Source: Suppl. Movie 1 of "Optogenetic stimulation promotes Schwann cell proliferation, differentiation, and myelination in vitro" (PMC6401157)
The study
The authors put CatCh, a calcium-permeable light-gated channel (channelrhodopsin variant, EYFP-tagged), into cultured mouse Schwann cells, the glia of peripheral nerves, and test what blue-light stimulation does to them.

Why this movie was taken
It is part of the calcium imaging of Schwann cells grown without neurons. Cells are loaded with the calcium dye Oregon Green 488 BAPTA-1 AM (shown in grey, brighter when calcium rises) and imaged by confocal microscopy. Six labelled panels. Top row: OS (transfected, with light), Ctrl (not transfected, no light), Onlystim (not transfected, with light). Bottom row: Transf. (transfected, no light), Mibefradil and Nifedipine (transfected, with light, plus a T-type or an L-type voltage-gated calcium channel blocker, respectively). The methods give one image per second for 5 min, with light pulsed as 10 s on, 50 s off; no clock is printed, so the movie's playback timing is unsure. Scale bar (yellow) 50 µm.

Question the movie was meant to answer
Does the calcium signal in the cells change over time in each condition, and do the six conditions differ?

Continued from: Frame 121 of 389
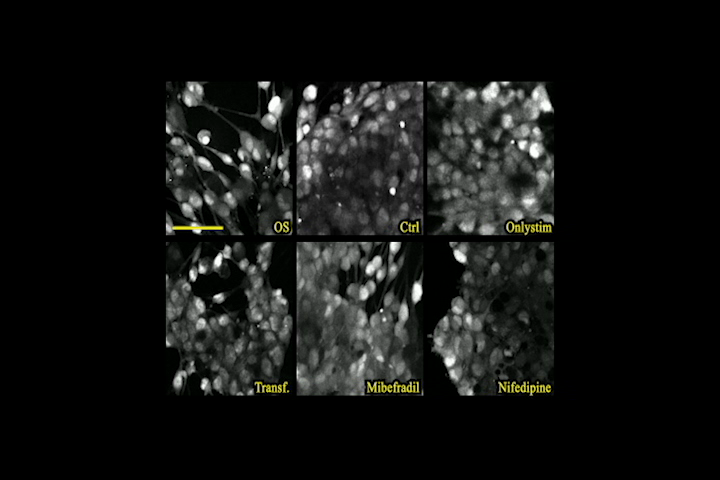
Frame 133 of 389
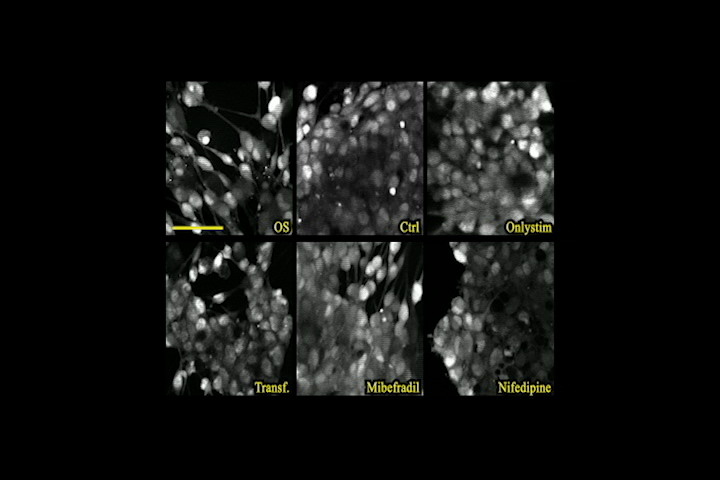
The OS Schwann cells lose much of their calcium signal here, replaying the decline that followed the blocker-culture events in the first pass. Their average gain falls from nearly 30% to under 20%, while non-responding neighbours change by only about 1%. This is clearance, not a plateau. If one pass lasts 5 min, the signal needs about 100 s to fall to half its peak, whereas CatCh current decays within tens of milliseconds of light-off (PMC5074463), so slow extrusion, store release or store-operated entry must set this tail.

The Transf. cell bordering the gap climbs to about a third above its start and holds there, the clearest rise of this interval and one that occurs without light. The mibefradil margin cell falls straight back to its earlier level, while the upper-edge nifedipine cell reaches its peak and only begins to slip.

No OS cell is newly recruited. The stretch covers about 50 s, so by itself it could fit inside one dark period. The faint banding across cells in several cultures comes from two images blended together, not from a calcium oscillation. Ctrl and Onlystim show no new rise.

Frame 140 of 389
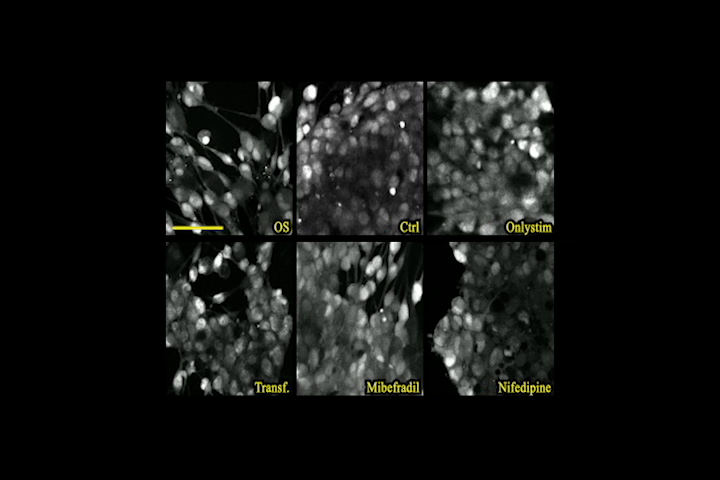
The Schwann cells recruit no new calcium response, and the OS responders keep returning toward baseline. Their average gain drops again, from about 18% to 13%, with the touching pair across the gap fading fastest and the first responder slowest. The dying OS cell also goes on losing signal from its dim lobe around a bright core, a slow leak without a further abrupt step.

The quiet says more with every image. If one pass lasts 5 min, OS has recruited no clear new cell for about 2 min, so about two of the light pulses should have fallen in this time. They evoked no visible shared rise. Saturation cannot explain this, because the cells are well below their peak and would have room to brighten again. Depleted stores, inactivated channels or brief rises lost between images are possible; alternatively, light may not have directly triggered the earlier response.

The upper-edge nifedipine cell starts to fade slowly. The Transf. cell beside the gap holds its gain of about a third. Ctrl and Onlystim show no new event, and mibefradil only small fluctuations.

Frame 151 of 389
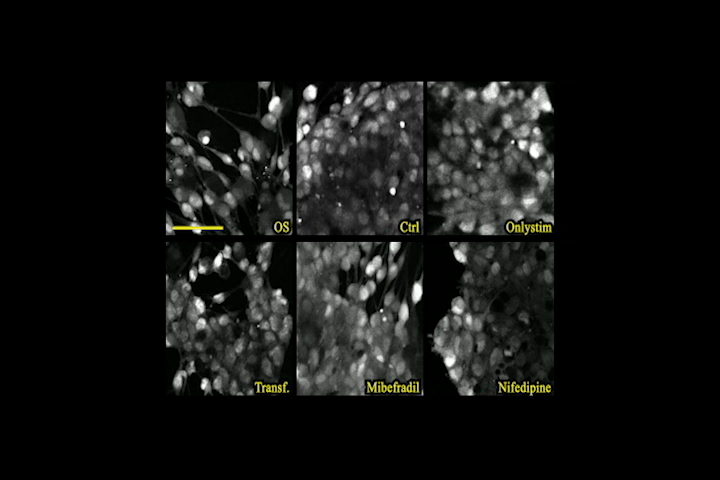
The fourth nifedipine Schwann cell raises its calcium again, replaying the event near frame 79, so it is not a new response. This cell, at the upper end of the bulging free edge, holds its level and then brightens by about a quarter in the last step without changing shape, while the cells touching it barely respond. A late rise suggests that this cell's calcium source was still available after several presumed light pulses, so L-type channels again look dispensable if the drug blocks fully.

If one pass lasts 5 min, this rise follows the upper-edge cell's by five images, about 2 min, with an uncertainty of one image. Two 60 s periods fit, but so would many other intervals, so the timing neither supports nor excludes light.

In OS the transient is almost over. Its responders average only a few percent above their starting level, and only the first responder and the upper cell of the far pair remain clearly raised. The upper-edge nifedipine cell fades further. A patch in mibefradil rises and then dims by about a tenth, one more small fluctuation. The Transf. cell by the gap stays raised; Ctrl and Onlystim show no new rise.

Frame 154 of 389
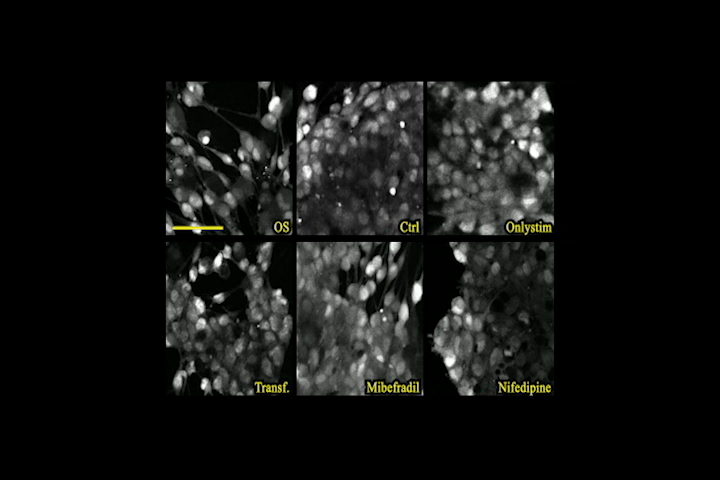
Nothing can be learned about new calcium events here, because these frames hold the same image as the last step and no recording time passes. The absence of recruitment is therefore no evidence about light, CatCh or clearance, and whether the fourth nifedipine responder's rise lasts cannot be told.

The held image shows where each culture ends. The OS responders are close to their opening levels except the first responder and the upper cell of the far pair, so most of that culture has restored its calcium balance. In nifedipine, the upper-edge cell keeps part of its gain and the cell at the upper end of the bulge has just risen, while the first two edge responders have largely recovered. The Transf. cell by the gap and, more weakly, the Ctrl margin cell remain raised without light. The few small, intensely bright bodies in Ctrl are unchanged throughout and are probably dead cells or fragments retaining dye, so their brightness should not be read as high calcium in living cells.

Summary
Schwann cells keep cytosolic calcium low with pumps. CatCh lets in calcium and other cations under blue light, and native channels or internal stores may add more. The movie shows one pass of 13 different images, each held for five to seven frames, and repeats it about five times; frames 80–389 add no replicates. If a pass covers 5 min, images lie 23–25 s apart, too coarse to resolve 10 s light pulses.

In OS, a rounded, probably dying cell began leaking dye at frame 7. The spindle cell whose process reaches it rose at frame 14, several neighbours at frame 20, and cells up to about 70 µm away by frames 26–31. The response then faded smoothly: responders averaged 35% above baseline at frame 31, 18% at frame 56 and 4% at frame 79. Non-responders fell by only about 7% over the whole pass, so bleaching explains little. Elsewhere single cells rose: nifedipine (frames 7, 14, 44, 74), Ctrl (26–31), Transf. (26, and 44–50) and Onlystim (37). A few mibefradil cells fluctuated by 10–15%.

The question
Yes, calcium signal changes over time, and in these six fields OS stands out. Of the measurable cells, 7 of 31 in OS had a sustained rise above 20%, against 1 of 49 in Ctrl, 1 of 39 in Onlystim, 2 of 43 in Transf., none of 41 in mibefradil and 2 of 32 in nifedipine (whose first responder was too bright to count). Compare frames 1, 31 and 79 in OS. Only OS shows a multicellular rise, and blocker cultures show far less, as expected if voltage-gated channels amplify the response.

The movie cannot show that CatCh and light caused the difference. There is one field per condition, with no pulse marks; OS cells are sparser; and OS alone contains a cell that visibly bursts. Unlit Ctrl and Transf. cells can rise by a third or more. The paper's second movie reuses this same OS recording, so it is not a replicate.

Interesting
1. OS shows one slow rise and fall, although about five pulses are expected. CatCh current decays within tens of milliseconds after light (PMC5074463), so stores, store-operated entry or slow extrusion probably shape the tail; the lack of repeats suggests depleted stores or a trigger other than each pulse. The single transient is certain within the sampling, the mechanism is not. Full-rate traces with pulse marks, then store depletion or an Orai blocker, would test it.

2. The OS response may be an injury signal. Responding cells farther from the bursting cell tended to rise later (rank correlation 0.55, 17 spots), and cells in the lower network mostly stayed out. Primary Schwann cells answer ATP with a calcium peak (PMC4876115), and ATP from injured bone cells triggers neighbours (PMC6205812). Confidence is moderate for the order, low for ATP. Laser-killing single cells with apyrase, in unlit CatCh-free cultures, would test it.

3. Clear responders in nifedipine and Transf. border free space, and the Ctrl one lies near its sheet's margin. Edge cells might experience more tension, express more CatCh or load dye better. Confidence is low with so few cells. Mapping EYFP and responses against distance from the edge, then blocking Piezo channels, would separate these.

